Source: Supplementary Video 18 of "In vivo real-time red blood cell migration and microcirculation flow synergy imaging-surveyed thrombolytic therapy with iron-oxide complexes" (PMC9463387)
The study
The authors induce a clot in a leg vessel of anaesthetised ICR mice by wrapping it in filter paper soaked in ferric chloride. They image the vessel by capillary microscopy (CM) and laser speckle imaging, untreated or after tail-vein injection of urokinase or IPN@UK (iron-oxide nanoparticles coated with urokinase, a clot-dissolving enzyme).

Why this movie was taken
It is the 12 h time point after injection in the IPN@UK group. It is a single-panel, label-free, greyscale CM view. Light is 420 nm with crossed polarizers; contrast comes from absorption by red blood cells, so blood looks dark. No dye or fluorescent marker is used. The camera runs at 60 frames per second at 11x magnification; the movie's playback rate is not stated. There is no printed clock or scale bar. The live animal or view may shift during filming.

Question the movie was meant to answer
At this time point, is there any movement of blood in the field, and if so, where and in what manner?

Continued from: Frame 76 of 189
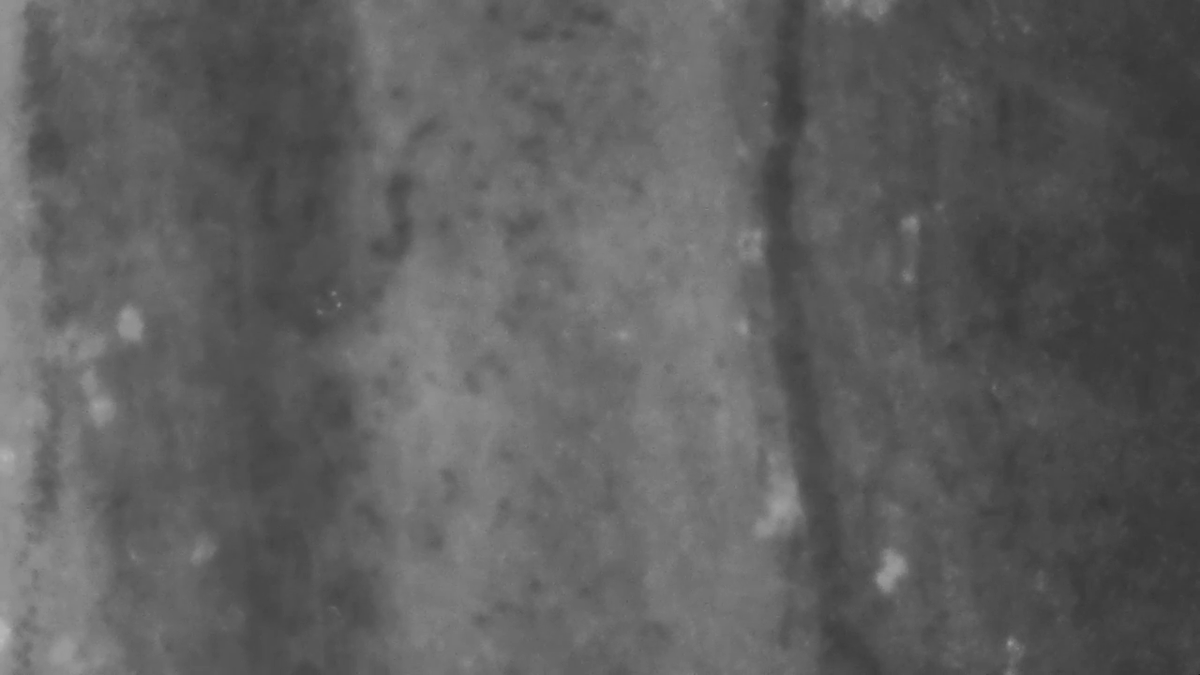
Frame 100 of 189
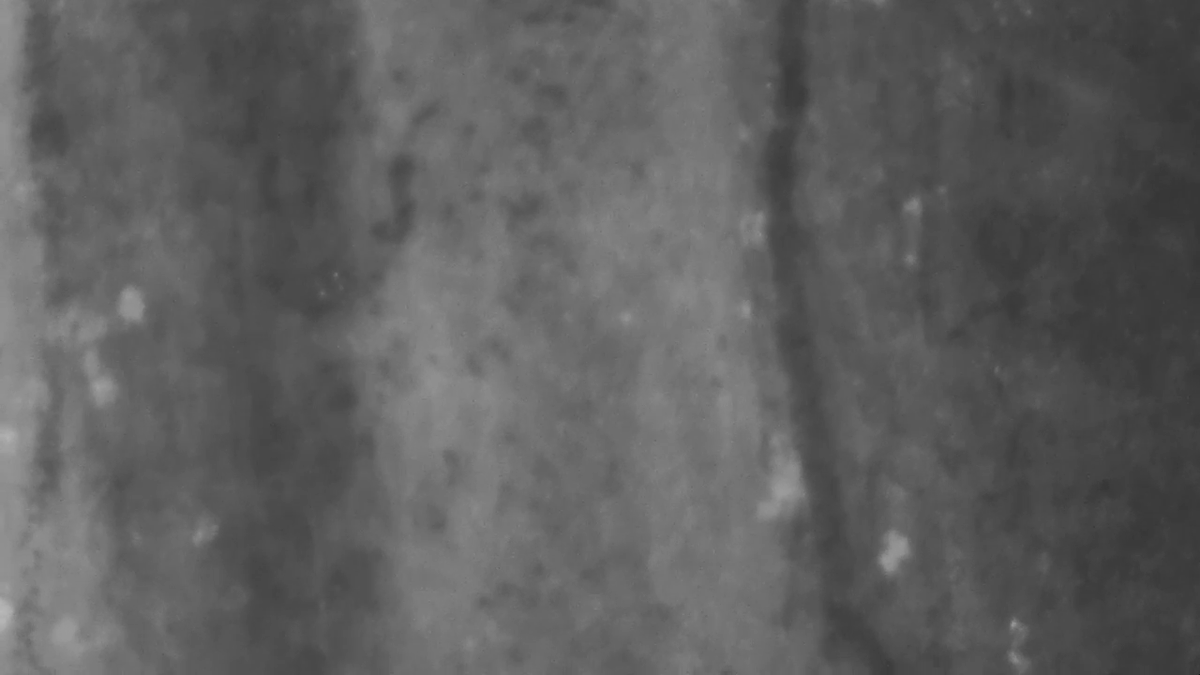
Blood at the broad vessel's near margin still creeps toward the hooked segment, through both the leg's rest and its renewed slide. Measured against the nearby specks, dark patches advance about one thin-vessel width in ten to twelve frames, roughly half the pace seen when the leg first came to rest. The stream may be losing driving pressure, or a fresh set of patches may be travelling closer to the wall.

The leg rests for about half of this interval, then begins sliding along the vessel axis, slowly at first and faster toward the end. Both vessels, the hooked segment and the flecks travel together by nearly equal amounts. The slide brings in more of the thin vessel's lower end, as the earlier move did. A renewed breath, settling muscle or stage drift could each cause it. During the rest, the tissue also steps slightly toward the broad vessel's far side and soon returns, much like the earlier twitch.

The thin vessel stays filled, and its darker stretch moves with the kink; the newly exposed end looks more like a simple bend than a branch point. The broad vessel's wider streaks move with its margins, which favours fixed contrast deeper in the band.

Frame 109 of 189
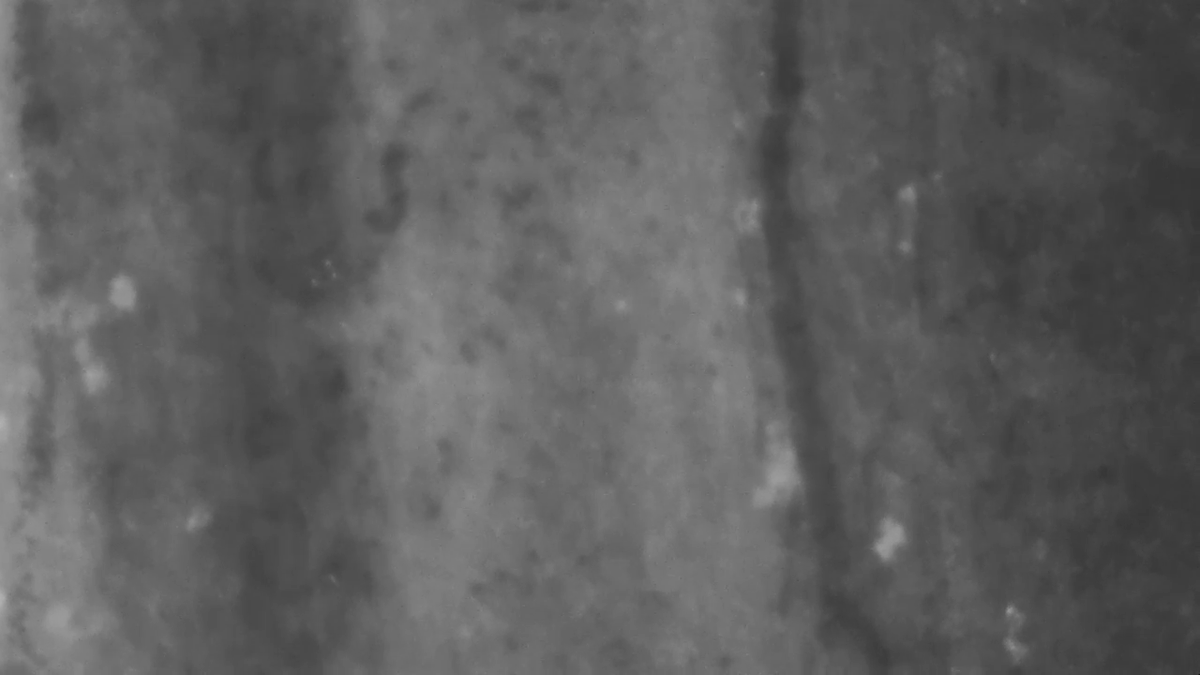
The leg keeps sliding along the vessel axis and also moves toward the broad vessel's far side, yet blood still creeps ahead of it along the broad vessel's near margin. Dark patches gain on the nearby specks by only a small amount per frame, in the same direction as before, slowest beside the pale projection.

The leg's axial slide eases after the first few frames, while the sideways part becomes clearer toward the end. The hooked segment and the broad vessel's margins move sideways about twice as far as the flecks beside the thin vessel, although their axial shift is similar. This firms up the hint of tilt or stretch from the earlier twitch. Pure stage drift would shift everything alike, so the tissue is probably tilting or deforming with a breath or muscle movement.

The hooked segment sharpens, probably through refocusing, but keeps its form, as stranded blood or pigment would. The broad vessel's wider streaks travel with its margins. The thin vessel stays filled with its darker stretch at the kink, and no blood is seen to advance along it.

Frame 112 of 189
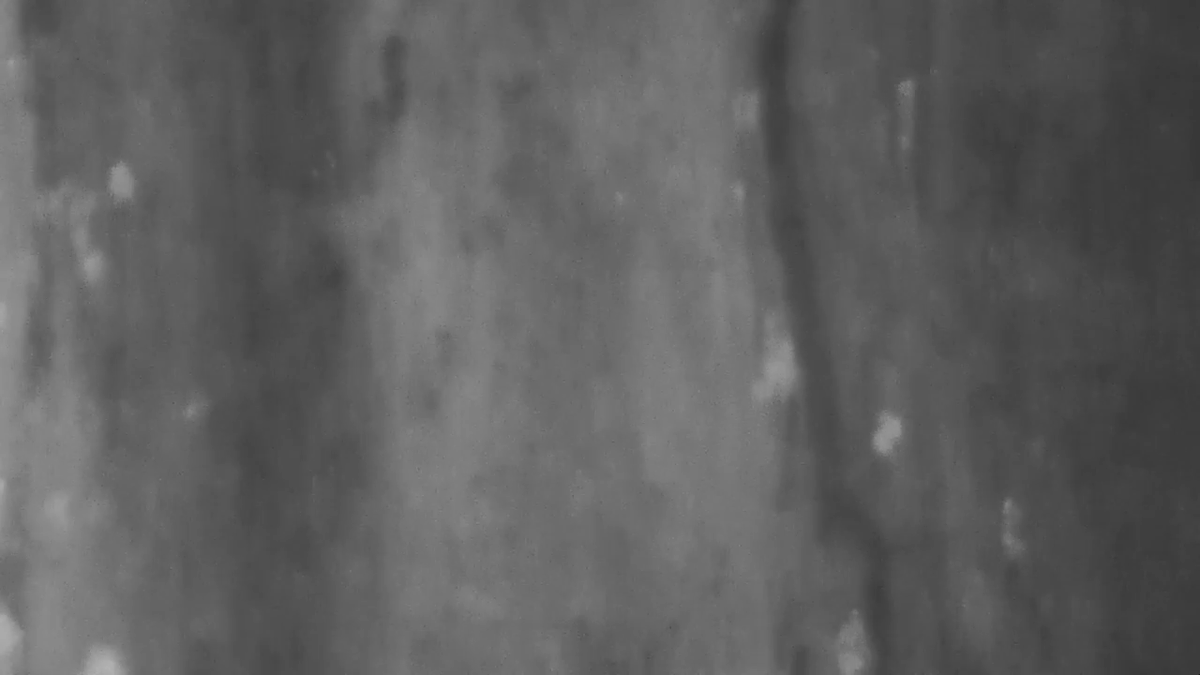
The leg now jerks along the vessel axis in the same direction as its earlier slide, so tissue movement rather than circulation explains this interval. It moves fast over two frames and slows in the third, while the sideways part almost stops. The hooked segment, the flecks beside the thin vessel and those at the broad vessel's far margin shift by nearly the same amount, so the tilt or stretch inferred last time doesn't continue. A twitch or breath could pull the leg this way, but this uniform shift fits stage or camera movement equally well.

Specks between the vessels smear into lengthwise streaks that resemble flow. They also cross tissue outside both lumens, and the specks partly sharpen as the leg slows, so these aren't red-cell tracks. The slow stream at the broad vessel's near margin is lost in the same blur and cannot be tested here.

The thin vessel's lower end now shows a double bend that returns to its original course. A faint shadow at the bend leaves a small branch possible. The vessel remains filled, without a trackable gap or cluster, so its perfusion stays undecided.

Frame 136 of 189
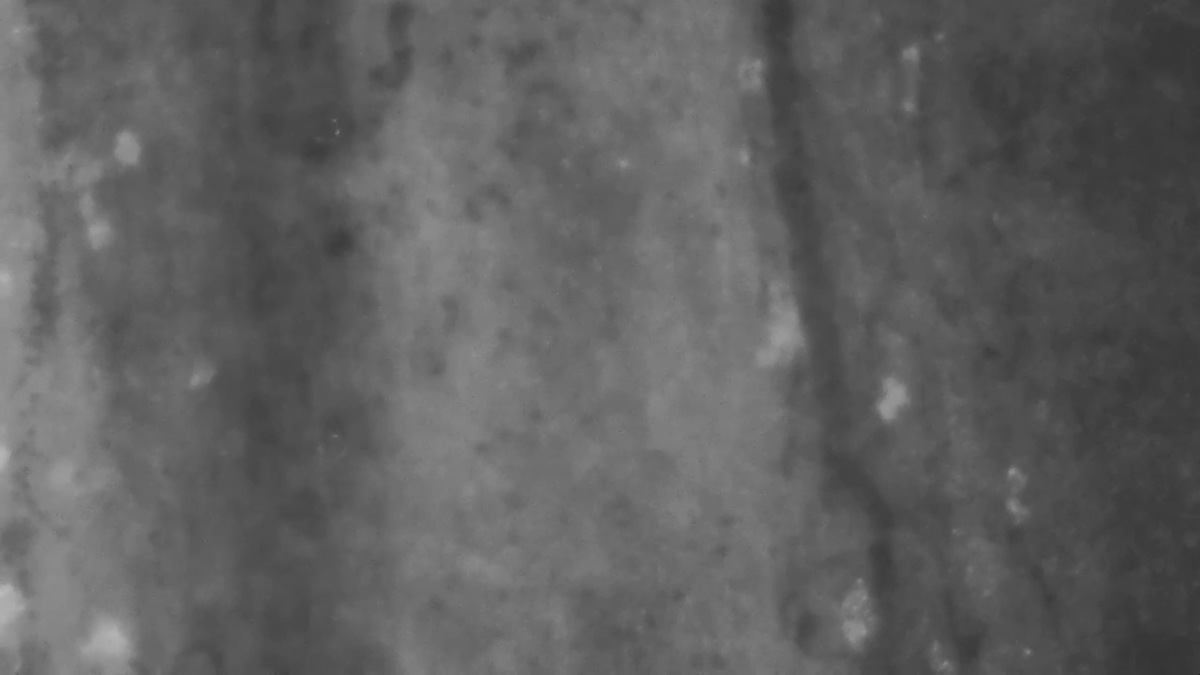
With the leg settling, the broad vessel's near margin again shows blood creeping toward the hooked segment. The leg finishes its slide, slowing sharply within about eight frames, then lies nearly still apart from small sideways steps. Dark patches advance along the margin at about one thin-vessel width every 10 to 20 frames, slowing beside the pale projection, and faster slightly inside the vessel than at its edge. The same direction and the same slow zone as before the jerk show that the stream survived the movement.

A compact dark spot lies in that slow zone, just below the hooked segment, and keeps its distance from the nearby pale flecks. It may be residual clot, packed red cells or pigment at the wall. It looks darker than before, but so does a neighbouring dark patch, so better focus may contribute. The wider bands deeper in the vessel keep their places, as do the specks between the vessels, which further supports fixed structures there.

The thin vessel remains filled, with no advancing gap. Beside its bend, a faint curved dark outline makes a small branch or capillary loop more plausible, but a tissue boundary is possible. Uniform, unmarked flow in it still can't be excluded.

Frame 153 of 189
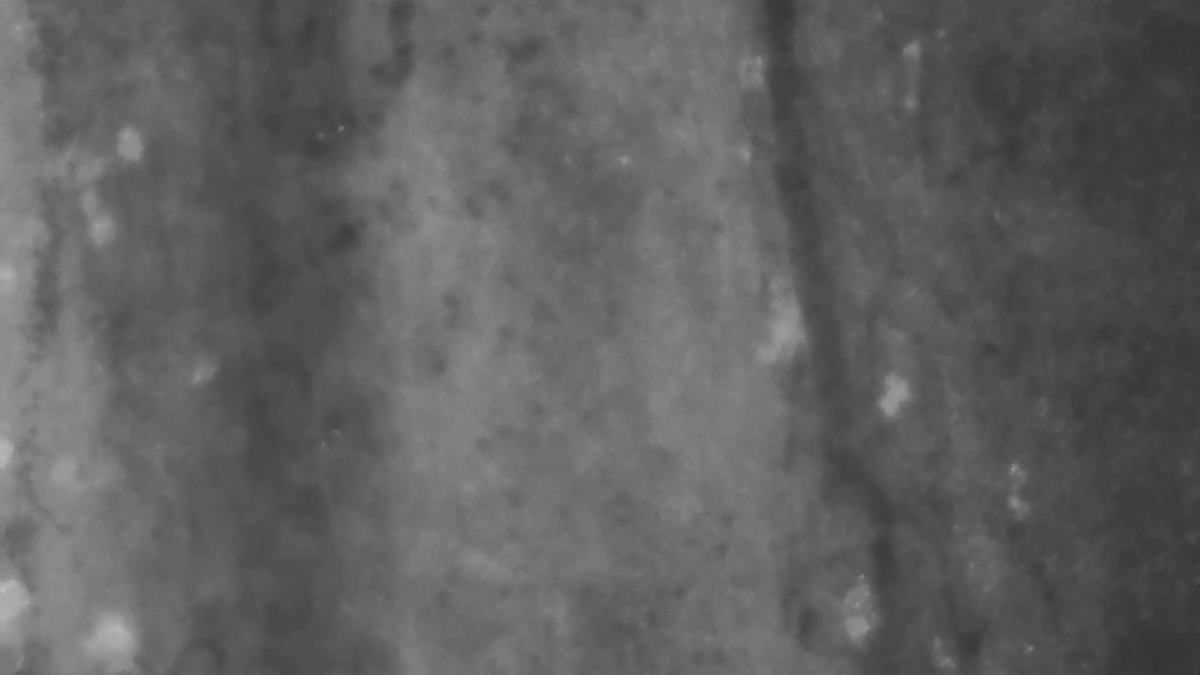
Slow flow persists along the broad vessel's near margin while the leg stays almost at rest, making only a very small shared shift. The shifting mottling there is not random: patches move steadily toward the hooked segment by about one thin-vessel width in 16 to 20 frames, while the tissue specks keep their places. Movement fades outside the vessel's edge and in the wide bands deeper inside, so the stream occupies only a narrow part of what can be seen. This is close to its slowest pace so far.

The compact dark spot in the slow zone becomes more drawn out obliquely, and its centre shifts slightly toward the hooked segment relative to the flecks. Slow red cells joining or leaving a clump at the wall could do this, as could a fixed deposit seen at a new tilt.

The thin vessel's column stays filled and unbroken, and its bend is unchanged, with no advancing gap. The broad vessel is therefore carrying some blood along this margin, whereas the thin vessel's perfusion remains unproven.

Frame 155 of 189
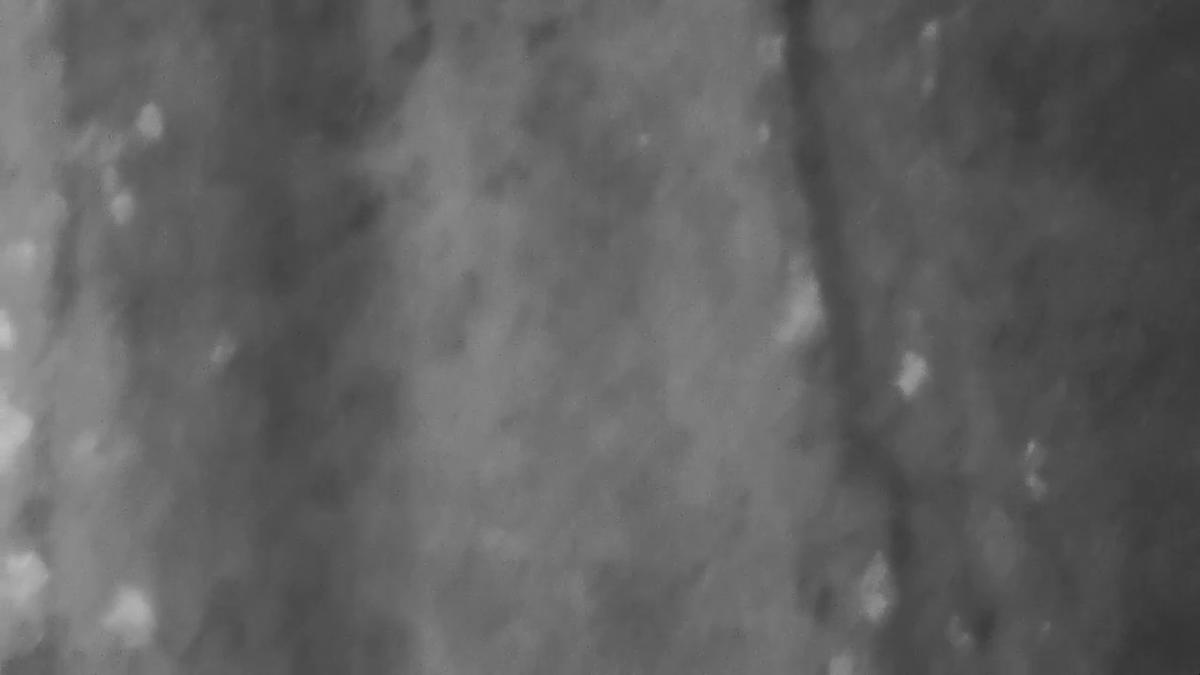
The leg jerks obliquely again, toward the thin-vessel side and along the vessel axis, so tissue movement rather than circulation explains this interval. The first step has a larger sideways share and the second is mostly axial. Flecks beyond both vessels shift by nearly the same amount, so the leg moves as one piece without visible stretch. A breath or twitch could do this, as could a nudge to the stage or camera.

The compact dark spot at the broad vessel's margin moves about as far as those flecks, which favours a deposit, clump or pigment held at the wall. The broad vessel's mottling smears along the motion path, as do specks outside it, so the slow stream along its margin cannot be followed here.

The thin vessel stays filled through its bend, with no gap or cluster advancing along it, and its perfusion remains undecided.

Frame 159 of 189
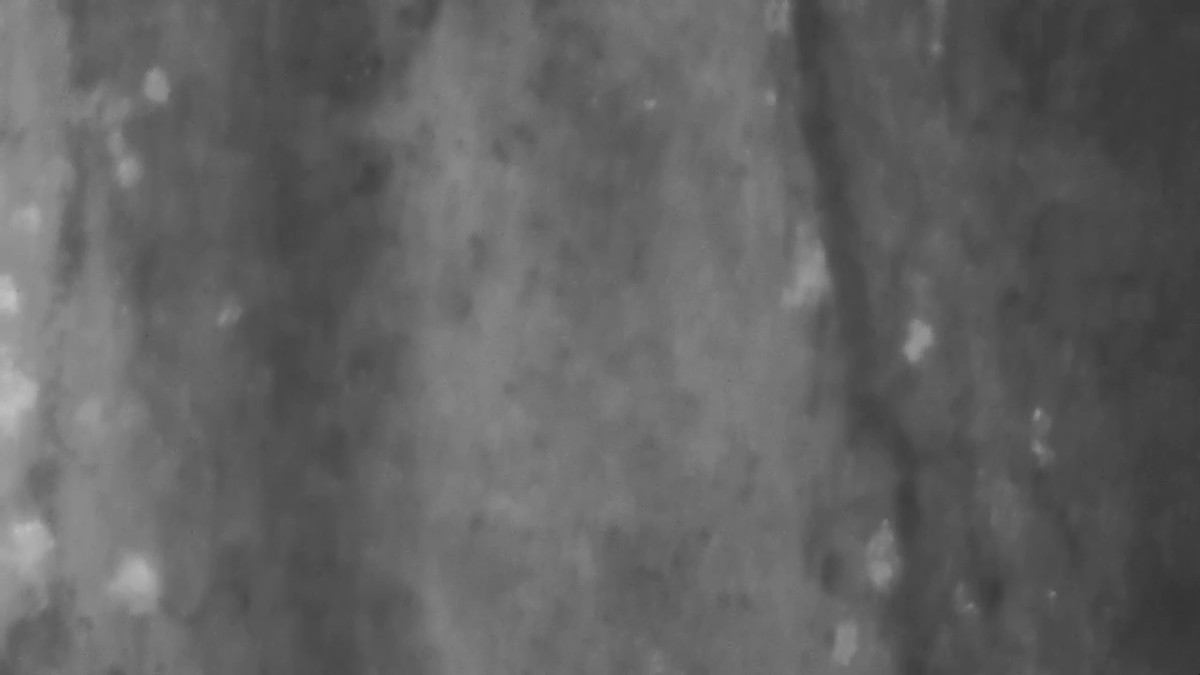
The leg keeps sliding along the vessel axis for three frames, in the direction that uncovers more of the thin vessel's lower end, then slows in the fourth. The sideways part of the last jerk has nearly gone. Flecks beyond both vessels shift by the same amount, so the tissue moves as one piece. This could be the end of a twitch or breath, or a stage movement.

As the slide ends, the lengthwise smears sharpen into round specks between the vessels, again showing that they were not red-cell tracks. The compact dark spot at the broad vessel's margin stays close to its place among the flecks and looks less drawn out, so motion or tilt may have contributed to its earlier elongation. Along that margin the slow stream is at most faintly suggested, because the slide still blurs the patches.

The thin vessel stays filled through its bend, and the curved outline beside it moves along too. No blood is seen to advance along it, but uniform flow could go unseen.

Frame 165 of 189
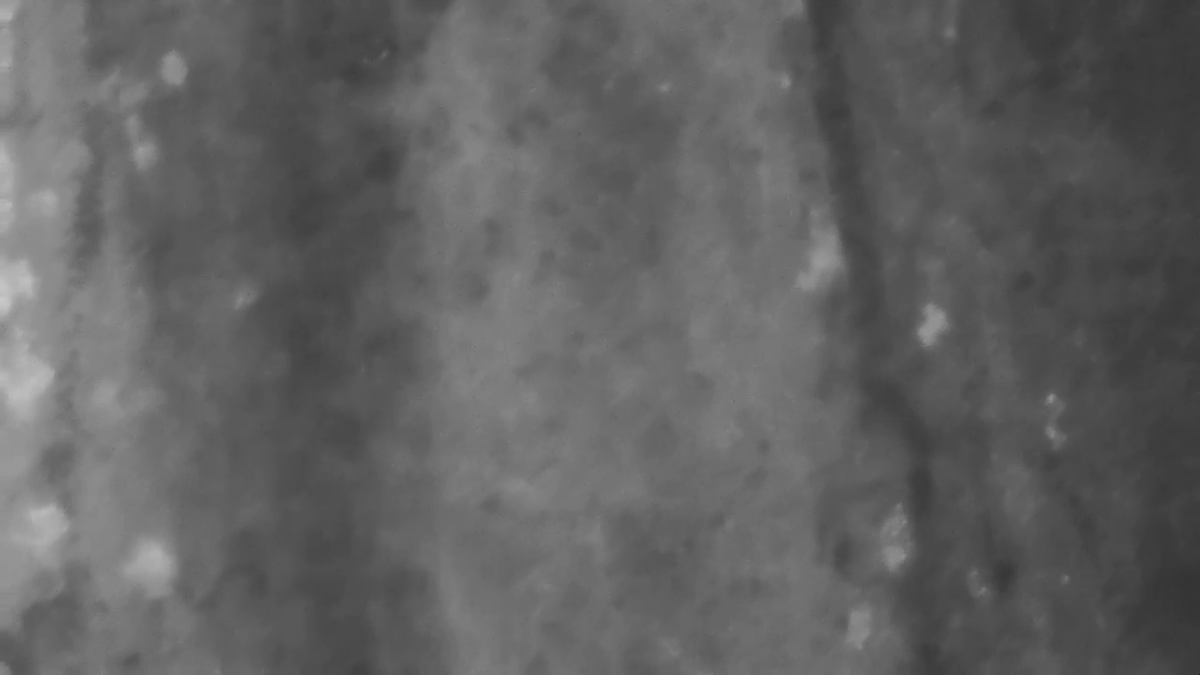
The leg rests for about two frames, then starts a slow oblique slide over the next four, so tissue movement explains most of the change. It continues along the axis in the same direction as the last slide, but now also moves toward the thin-vessel side. Flecks over and beyond the broad vessel shift sideways slightly farther than those beyond the thin vessel, a difference close to what can be measured. It could reflect slight tilt or stretch from a breath or muscle movement, although stage drift may account for most of the slide.

As the view sharpens, patches at the broad vessel's near margin again appear to gain a little on the tissue, toward the hooked segment. That agrees with the slow stream seen during the rests, though six moving frames support it only weakly. The compact dark spot there travels with nearby flecks, as a deposit or clump held at the wall would, and the broad vessel's wider bands move with its walls.

The thin vessel stays filled through its bend, with no cluster or gap advancing, and the curved outline beside it keeps its place, consistent with a side branch or tissue boundary. Uniform flow in it isn't excluded.

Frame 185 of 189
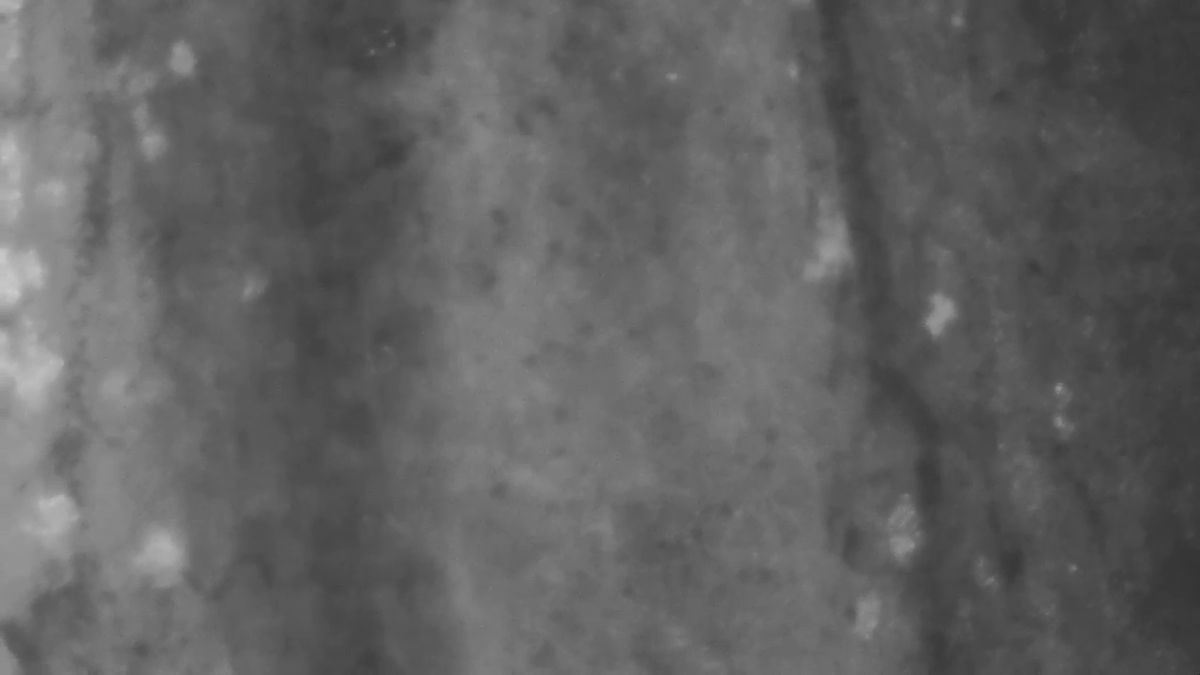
Blood again creeps along the broad vessel's near margin toward the hooked segment as the leg quietens. Against the tissue specks, its dark patches cover a thin-vessel width in about seven to nine frames in the lower stretch, and slow severalfold beside the pale projection, much as before. The stream has therefore not stopped after repeated jerks of the leg, and its lower part may have quickened slightly since the last rest.

The leg creeps along the vessel axis, slows to near rest, then steps toward the thin-vessel side over roughly the last three frames. Flecks near both vessels shift almost equally overall, so the slight tilt or stretch suggested last time gains no support. A small breath or twitch could cause this, but stage or camera movement fits equally well.

The broad vessel keeps its wider bands. The compact dark spot in the slow zone travels with nearby flecks but looks obliquely drawn out again as fine detail sharpens; this may be the true form of a deposit or clump of red cells, resolved by better focus.

The thin vessel stays filled through its bend, with no advancing cluster or gap. Uniform flow could still go unseen there.

